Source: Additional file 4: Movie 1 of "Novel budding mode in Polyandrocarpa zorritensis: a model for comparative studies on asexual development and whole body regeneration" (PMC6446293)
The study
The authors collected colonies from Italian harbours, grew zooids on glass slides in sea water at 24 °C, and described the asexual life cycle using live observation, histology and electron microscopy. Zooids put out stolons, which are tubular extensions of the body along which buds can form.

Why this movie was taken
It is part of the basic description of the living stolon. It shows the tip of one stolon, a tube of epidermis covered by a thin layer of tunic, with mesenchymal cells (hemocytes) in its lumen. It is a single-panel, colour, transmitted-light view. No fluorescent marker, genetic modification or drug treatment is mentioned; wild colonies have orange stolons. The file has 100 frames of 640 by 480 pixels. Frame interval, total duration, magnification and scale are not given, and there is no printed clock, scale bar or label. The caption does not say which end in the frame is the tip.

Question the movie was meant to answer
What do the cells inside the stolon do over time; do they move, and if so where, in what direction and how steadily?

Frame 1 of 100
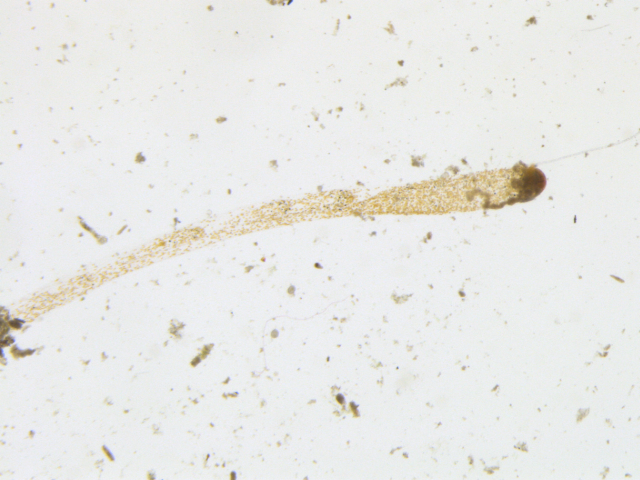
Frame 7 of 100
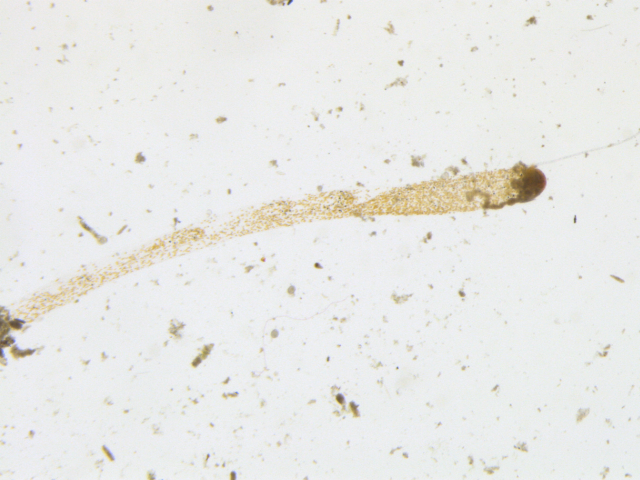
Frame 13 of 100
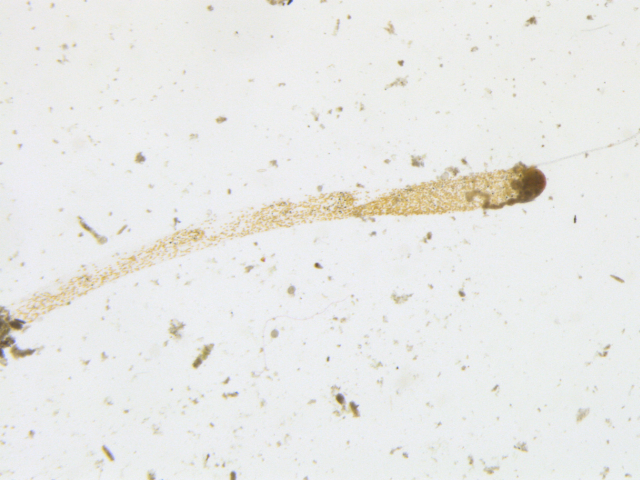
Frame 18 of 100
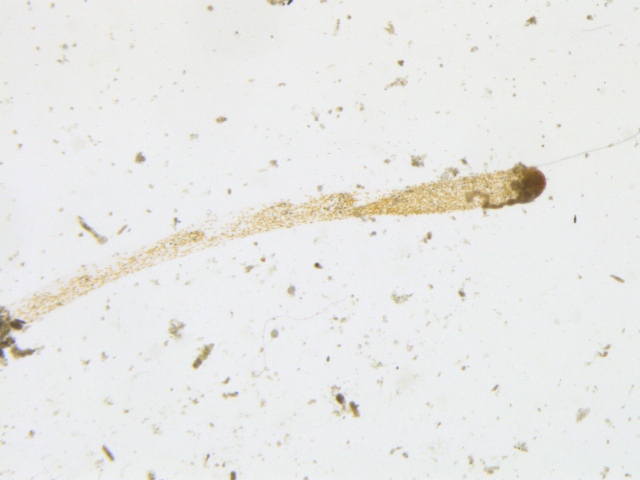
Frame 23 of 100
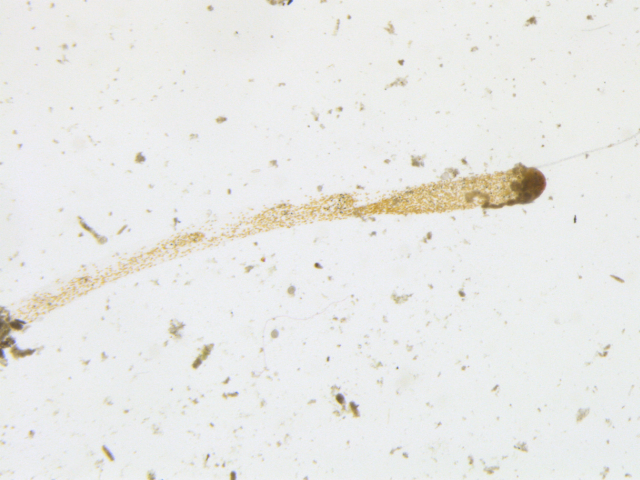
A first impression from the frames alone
Tidal flow: free cells reverse direction in step with tube emptying and filling. Seen: followed pigmented cells move zooidward while the tube narrows (about 1-17, one clump at 29-40), tipward late in filling (54-65), turn at about 65-67 with the tube at its widest, then move zooidward again. Established: in a blind tube, flow at any point must match the volume change beyond it, so the turn should come at maximum width. Inference: much of the transport near the tip is back-and-forth exchange, and net delivery may be small. Few cells could be followed, and wall motion hid them during 41-50.

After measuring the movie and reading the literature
Sea-squirt stolon cells reverse as tube stops filling
In one filmed runner of a colonial sea squirt, closed at its tip, loose cells drift toward the tip while the tube swells and then turn back at about the time its outer part is fullest, roughly as expected if it fills and empties like a tidal creek.

A stolon of Polyandrocarpa is a runner of epidermis, closed at its tip and open to the zooid. The first reader saw loose cells move toward the zooid as it narrowed, toward the tip as it filled, and turn at its widest. In this one movie that is broadly what the pixels show, but several parts could not be tested: refilling, net transport and the driving force.

Separating cells from wall matters. Most orange dots move slowly with the wall; free cells are fainter, faster traces. The most conspicuous zooidward object, frames 1-37, is not inside: it starts in open water and crosses the stolon.

The turn is the strongest evidence. All 4 tracks that ran tipward and spanned it reversed at frames 65-66; 5 further tracks spanning it were slow, with scattered turning frames. Among faster tracks, 14 of 14 ran tipward before, and 6 of 7 zooidward after. Linking gave 77 tracks inside, 13-27 after shuffling and 1 outside. Darker cells accelerated zooidward after the first maximum, and one clump stopped near minimum width.

'Widest' needs narrowing. Local width peaks at 61-66 in 5 of 9 positions, mainly distal; three nearer the zooid peak at 70-78. What should set flow is volume beyond the cell. With a middle threshold it peaks at 64-66 in 6 of 7 positions, but loose and strict thresholds give 65-72 and 59-64. Predicted and observed direction agree in 21 of 26 segments with the looser estimate, yet only 1 of 6 segments just after the turn agree; sharper edges remove much of that failure. Speeds mostly agree within a factor of two to three. One spot near the tip moved far faster than predicted.

Direction was not separable from chance in frames 22-27 and 76-93, nor in 41-50, where one noisy test ran against prediction.

The observation is confirmed; the mechanical reading is partly supported. That net delivery is small is not shown. Heart pressure and stolon wall contraction remain equally possible drivers.

How new is it? The source states, citing this movie, that hemocytes switch direction periodically; only the relation to filling is added. Rhythmic ampulla contraction and reversing vessel flow are known in Botryllus. This is expected physics in one stolon of another species. The next test is beads or labelled cells at a known, faster frame rate over many cycles, with the stolon intact and then severed.

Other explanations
1. Through-flow from the zooid heart, reversal merely accompanying width change (0.13). Against: the source describes no septum, and among faster tracks 0 of 14 before the turn and 1 of 7 after ran the other way. For: the source describes anastomosed ampullae parallel to the vessel, so a local return loop is possible; refilling is untested.
2. Wall stretching alone (0.03): against, free traces cross wall dots at several px/frame. For: many linked tracks, and 4 of the 9 spanning the turn, are wall-like.
3. Drifters outside the stolon (0.02 overall): true of one object in frames 1-37, perhaps of the near-tip spot; but 1 outside track against 77 inside.
4. Chance linking (0.02): against for frames 54-74 (77 against 13-27); not rejected for 22-27 and 76-93.
Driver, untested: active stolon wall contraction and passive filling by zooid heart or body pressure give the same continuity relation.

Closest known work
Nearest: PMC6446293 (source, opened): periodic direction switching stated for this same movie. Left as new: only the timing of one turn relative to filling, and a rough flow-volume comparison, in one stolon.
PMC9720745 (Botryllus schlosseri, passages opened): ampullae contract synchronously and rhythmically, about 0.011 Hz. Same: rhythmic volume change of blind epidermal vessels. Differs: species; passages read do not match cell tracks to volume.
PMC8060491 (Botryllus vessel ageing, passages opened): blood-flow kymographs with marked reversals, vessel diameters. Differs: no within-cycle volume balance in what was read.
PMC5160921 (Corella, passages opened): periodic heart reversal, typically every one to three minutes; cites an argument against the heart merely shifting blood between sinuses. Differs: closed circuit in a solitary animal.
PMC4659590 (hydroid Podocoryna, passages opened): lumen oscillations and tip pulsations, flow driven by polyps. Differs: phylum and compartment.
PMC9308810 (P. zorritensis dormancy, passages opened): no flow measurements in the passages.
Nine searches returned no flow-volume balance in an ascidian stolon; older non-open literature was not reachable.

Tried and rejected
Orange dots as tracers: mostly wall. Pooled frame-to-frame cross-correlation: unstable with sparse spots, peaks of both signs in several windows, not used. Red channel for frames 41-50: no usable direction, and 4/15 against prediction at 49-52. Loose threshold width: volume peak 3-5 frames after the turn; sharper edges shift it to 59-66 at most positions, so the exact lag is method-dependent. Dark streak of frames 1-37 as a lumen clump: begins outside. Fast near-tip spot: exceeds prediction, unexplained. Not run: net displacement over a cycle (no cell lasts), bead or label tracking, severed stolon.

